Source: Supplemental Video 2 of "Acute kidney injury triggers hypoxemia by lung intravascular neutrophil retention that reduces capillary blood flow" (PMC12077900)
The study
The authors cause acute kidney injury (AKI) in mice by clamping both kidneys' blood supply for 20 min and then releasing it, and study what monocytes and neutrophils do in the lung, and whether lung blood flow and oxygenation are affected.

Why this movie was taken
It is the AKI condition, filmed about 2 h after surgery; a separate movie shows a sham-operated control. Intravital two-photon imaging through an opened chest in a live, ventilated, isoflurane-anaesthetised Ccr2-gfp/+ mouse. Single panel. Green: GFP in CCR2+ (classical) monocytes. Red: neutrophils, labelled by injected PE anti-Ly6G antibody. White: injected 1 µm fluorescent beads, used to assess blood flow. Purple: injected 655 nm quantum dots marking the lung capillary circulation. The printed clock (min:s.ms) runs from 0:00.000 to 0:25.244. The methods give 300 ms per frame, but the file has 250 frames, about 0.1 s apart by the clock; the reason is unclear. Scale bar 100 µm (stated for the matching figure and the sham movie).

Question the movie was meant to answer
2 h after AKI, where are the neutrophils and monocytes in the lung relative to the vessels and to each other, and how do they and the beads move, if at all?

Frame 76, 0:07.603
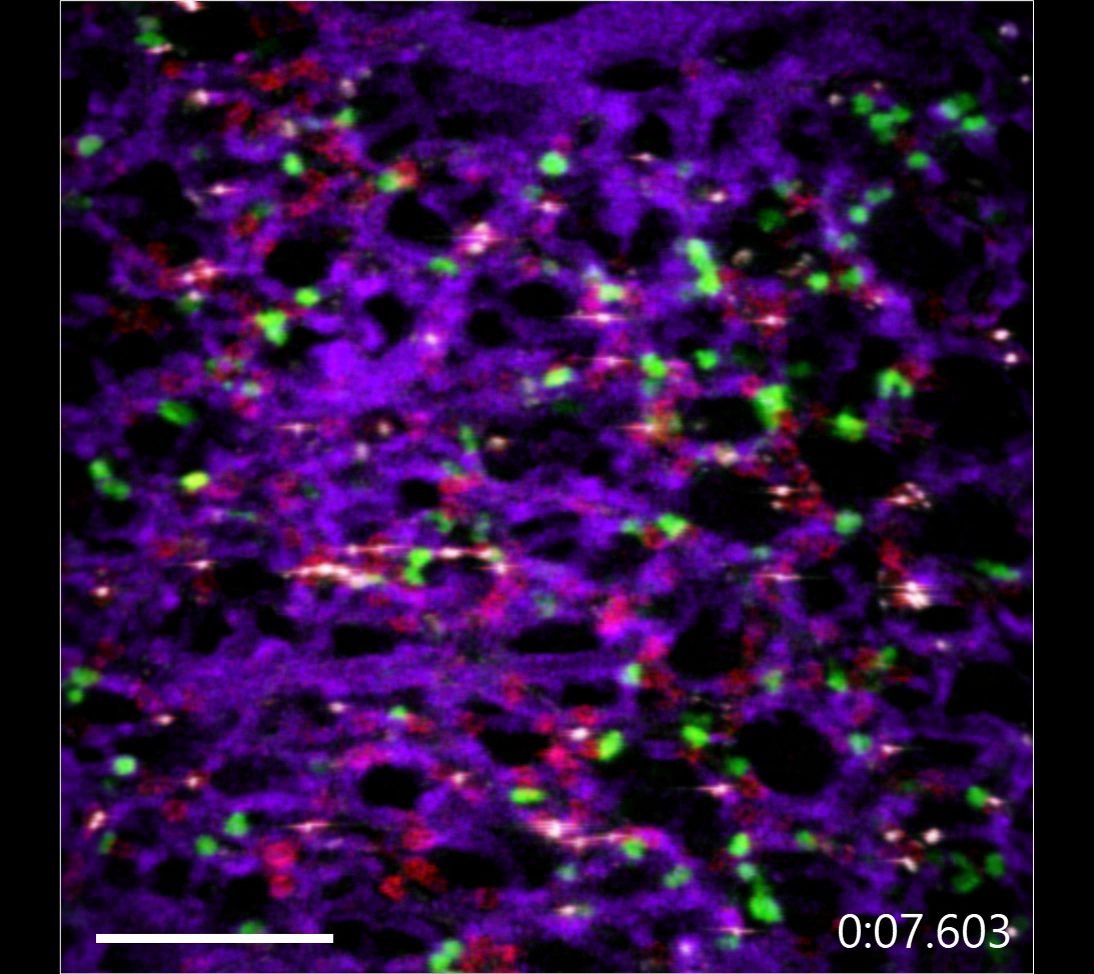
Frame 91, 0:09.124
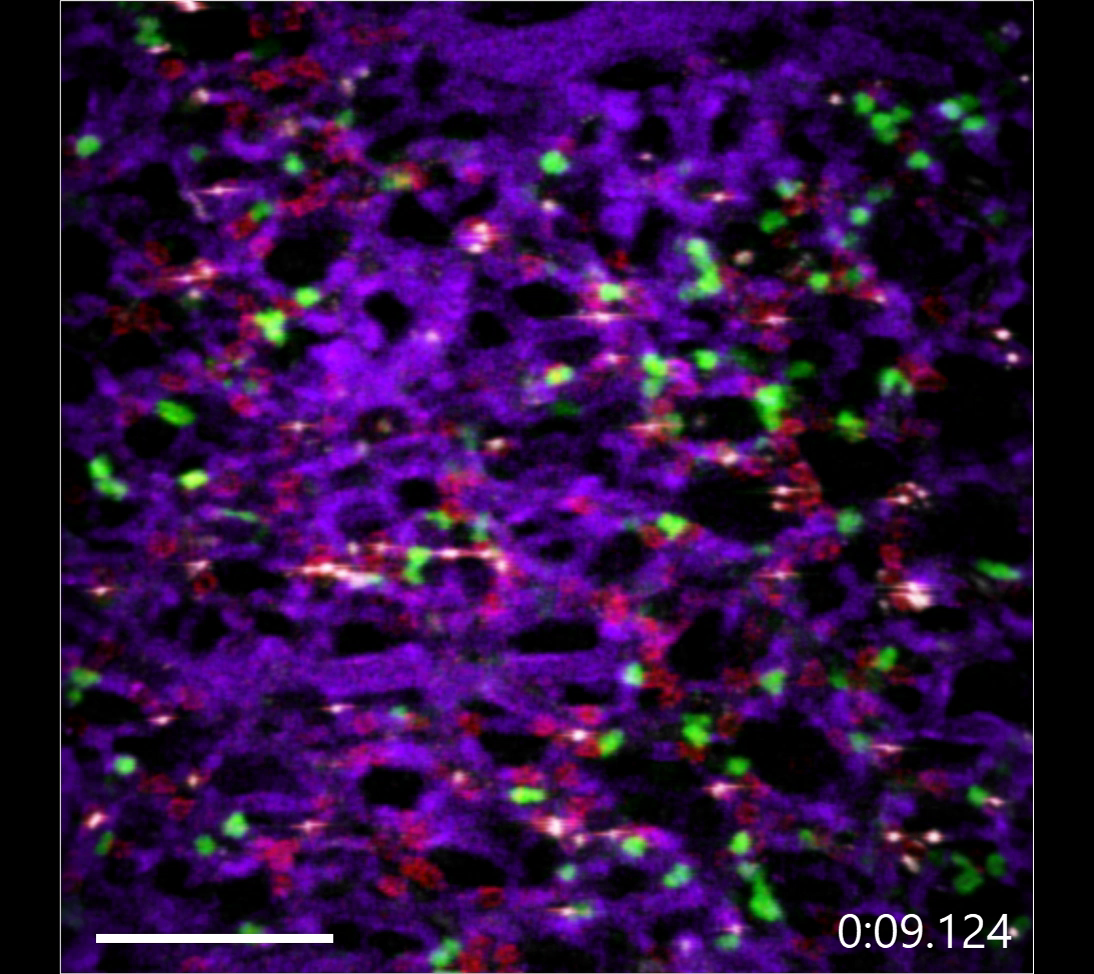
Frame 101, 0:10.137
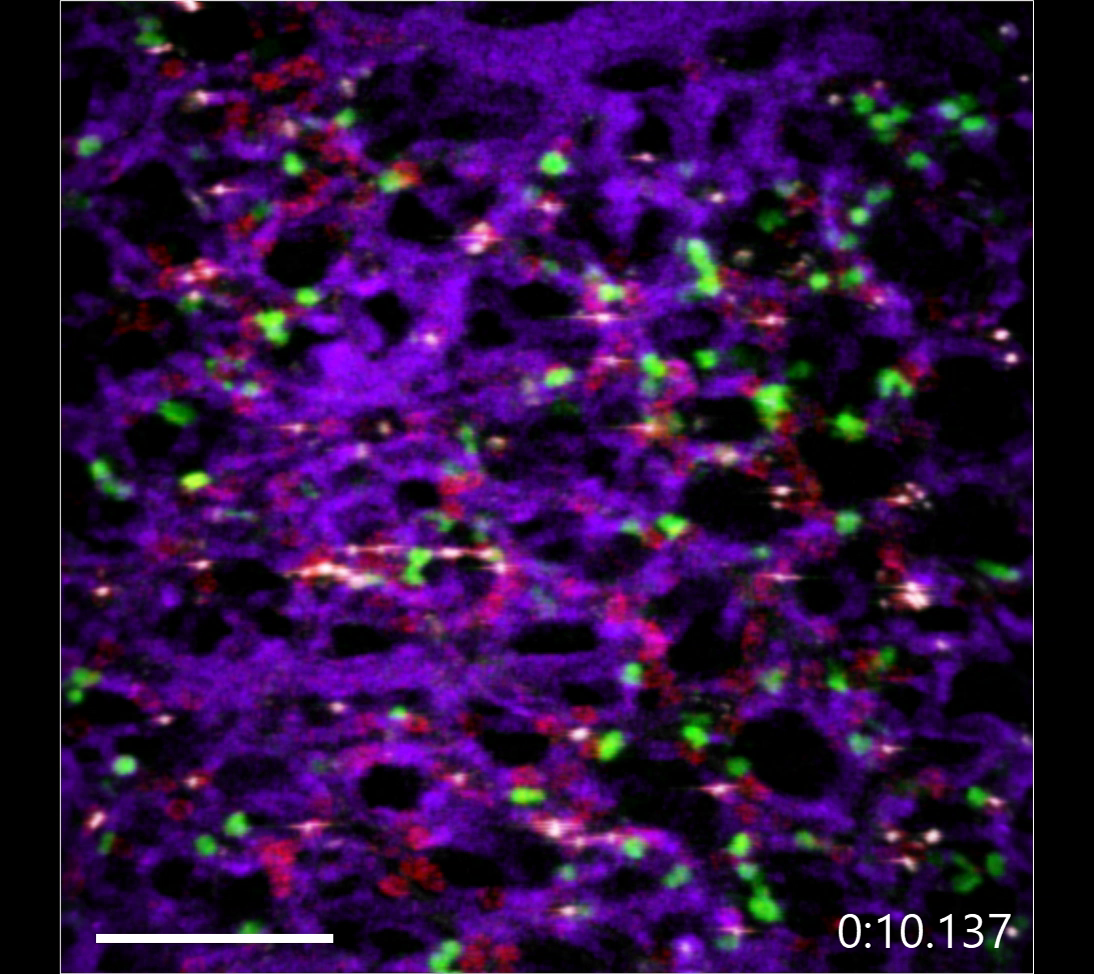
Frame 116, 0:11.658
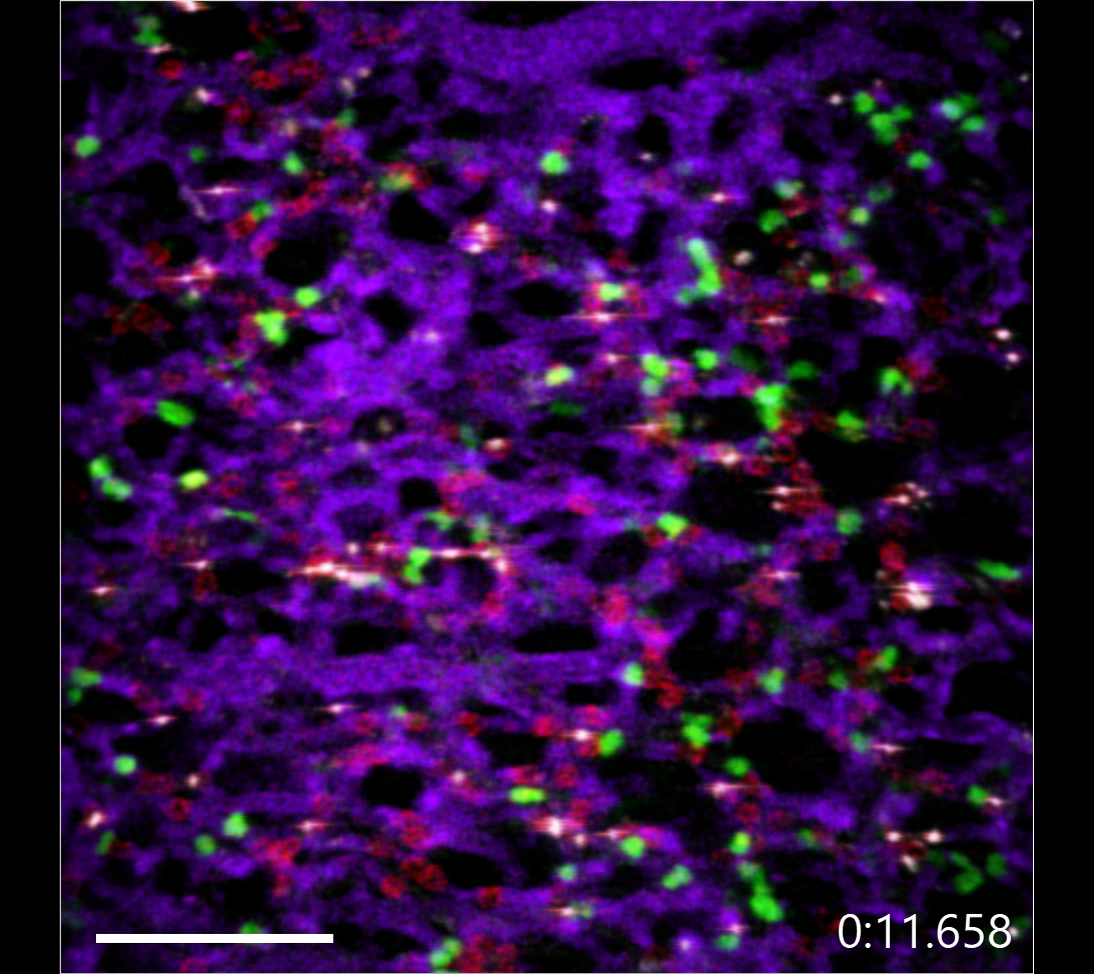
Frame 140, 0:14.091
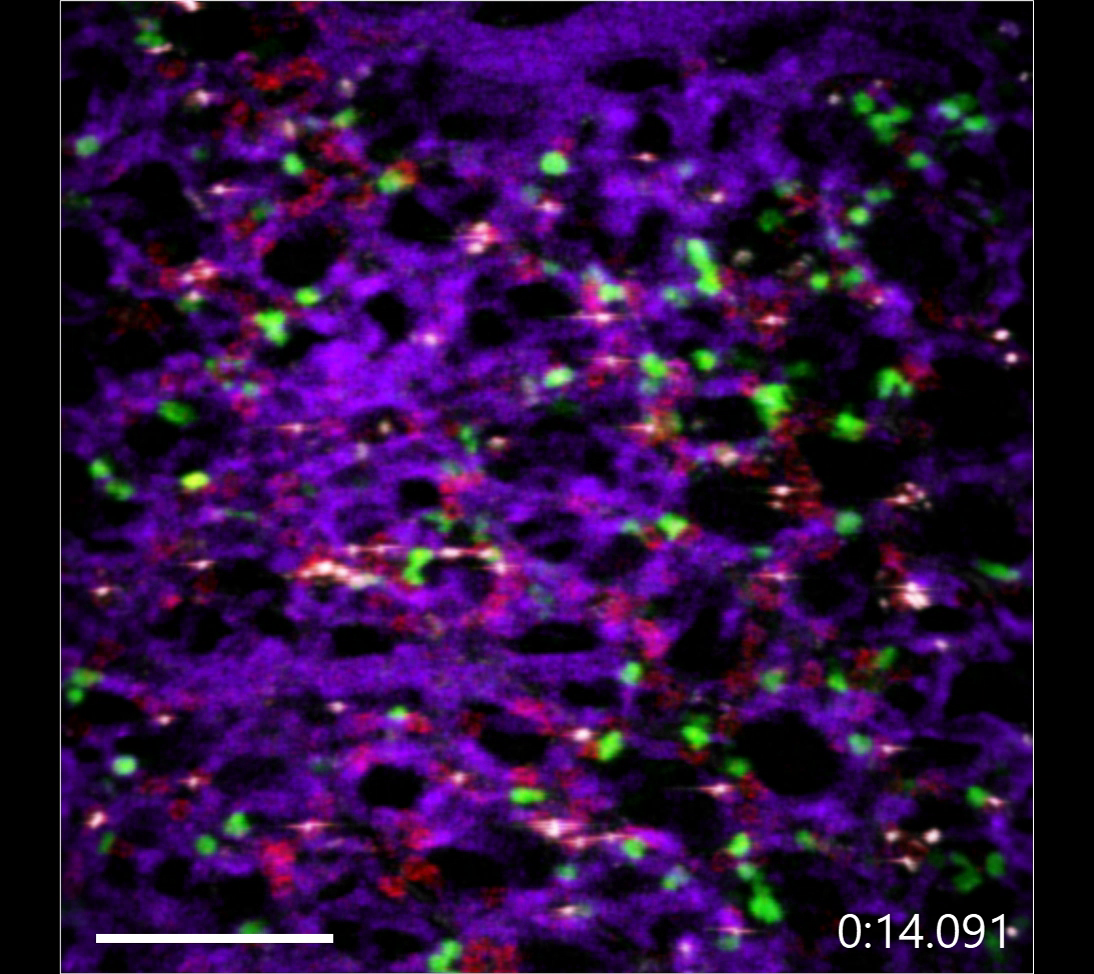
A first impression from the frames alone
A preferred monocyte passage repeatedly slows cells, and two arrive almost together. Seen: one monocyte arrives after frame 66, another near frame 183, and two more within about 0.1 s near frames 196-197. All slow near the same neutrophil-bead cluster. The last two then hold, touch and separate as the leader squeezes around an air space. No neutrophil was followed along this route. Inference: this may be a preferential feed with a partial stenosis. The near-simultaneous arrival could be a monocyte doublet, or two cells freed together by one upstream release.

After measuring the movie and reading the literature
Lung cells slow and queue at one bend
In one lung field of an injured mouse, four of the six clearly followed monocytes and neutrophils that came up one capillary route stopped at the same bend, and three of the six arrived within about 0.2 seconds of one another and then sat in a short queue, although the cause is untested.

What is not tested comes first. The movie is 25 s of one plane in one mouse. Lumen width, flow and the upstream vessel were not measured, dwell at comparable bends was not compared, and sham was not searched frame by frame for joint arrivals.

The passage itself is real. Four monocytes come up a dye-rich stretch quickly and slow near a branch, with no drift to explain it. It is the most re-used path for moving green cells in this field.

Two corrections matter. Neutrophils also use it: one (N1) enters at frames 2-3, waits 1.3 s at the bend and 1.0 s further left, and leaves. And the late pair came with another neutrophil (N2), clear from frame 197, which stays at the bend for at least 5 s. Some green light does leak into red, but N2's red persists after the green cell beside it moves away.

Of six followed cells, four held at this bend. M2 slowed close by and passed right of the bead cluster; M4 took an inner path and stopped further left. The four stopped 16-17 um from the cluster, so "all slow near the cluster" is too broad. Two more red flashes on the route, at frames 135-137 and 183-184, may be neutrophils that did not stop; if so, the shared stop is weaker than the count suggests.

A physical choke is the simplest reading, since N1 stopped with no labelled monocyte beside it. But the bead cluster was present for every arrival, so geometry and a partial stenosis cannot be separated. Holds were longer in the group (2.8 and at least 5 s) than alone (0.8 and 1.3 s), with only two cells on each side. N2 did not follow when M3 moved 13 um on, and the two monocytes were about 18 um apart within 0.4 s, which speaks against a firmly bound aggregate. Joint release upstream would fit M2 leaving as the group came in, but is unseen. Chance remains possible: the event was picked afterwards, and the naive figures assume only six arrivals.

Repeat use of one channel by neutrophils also occurs in sham, so it is not an injury effect. Stop-go passage and mechanical retention in lung capillaries are known, and the source paper already describes monocyte-led trains. What is left is one event in which a train-like row formed by arriving together. It does not contradict the paper's attraction model, which this movie cannot test here. Longer recordings with dwell time by cell type, and a frame-by-frame sham comparison, would decide.

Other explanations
1. Chance coincidence, about 30%. For: chosen after seeing it; the naive figures (three of six within 0.1-0.2 s: 0.001-0.004; two of four monocytes within 0.1 s: 0.05) assume six arrivals, and would rise if the two uncounted red peaks are cells. Against: three cells in one or two frames.
2. Stable monocyte doublet or aggregate, about 15%. For: touching at f197. Against: about 18 um apart by f200. A loose contact broken at the branch is not excluded.
3. Joint release or a brief surge from upstream, about 40%, compatible with the best explanation. For: M2 moves past the cluster at f196-197, as the group arrives. Against: other transits in the field are spread in time; upstream not in view.
4. Slowing caused by the neutrophil-bead cluster (partial stenosis), about 30%. For: it is present throughout, and M2 paused beside it. Against: 4 of 6 cells stop 16-17 um away and M4 about 33 um away.
5. Chemoattraction to a monocyte, about 10% for this event, untested. N2 arrives with the monocytes and does not follow M3 onward.
6. Artefact (drift, bleed-through): rejected for the six cells. A 0.81 s oscillation in frame differences is unexplained, and whether arrivals keep its phase was not tested.

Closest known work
Nearest: PMC12077900 (source, opened by passages): monocyte-associated neutrophil trains in the same movie. Left as new: one train-like group seen arriving together and queueing, with dwell times.
PMC7145899 (review, opened by passages): mechanical hindrance of leukocytes in narrow alveolar capillaries and divergent transit times; same proposed mechanism, no monocyte-neutrophil comparison at one site in the passages read.
PMC13419584 (preprint, opened by passages): neutrophils repeatedly stop, elongate and resume in lung capillaries; neutrophils only.
PMC12077883 (commentary, opened): slow monocytes appear to induce trains; no route or arrival data.
PMC12126238 (opened by passages): neutrophil deformation and transit in the lung; no shared stop site found.
PMC8089477 and PMC8754422: abstracts only.

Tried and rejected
Transit census: dominated in sham by cells bobbing in place, so no AKI-versus-sham rate is given; speeds capped by the linking limit. Recurrence map: used for green in AKI only; red and sham are contaminated by flicker of static cells. Red peaks at f135-137 and f183-184 were not followed well enough to count as cells, and are not excluded. Chance figures are post hoc. Dye brightness was not used as a flow measure. Rechecking the first draft removed four errors: the second stop was not shared by all; M3 and M4 were not shown to pass on opposite sides of an air space (M4 cut an inner path, and only later rounded an air space); the stop-to-cluster distance was understated; and one map area was misquoted. Which of M3 and M4 led depends on order across the blurred frames 196-198.

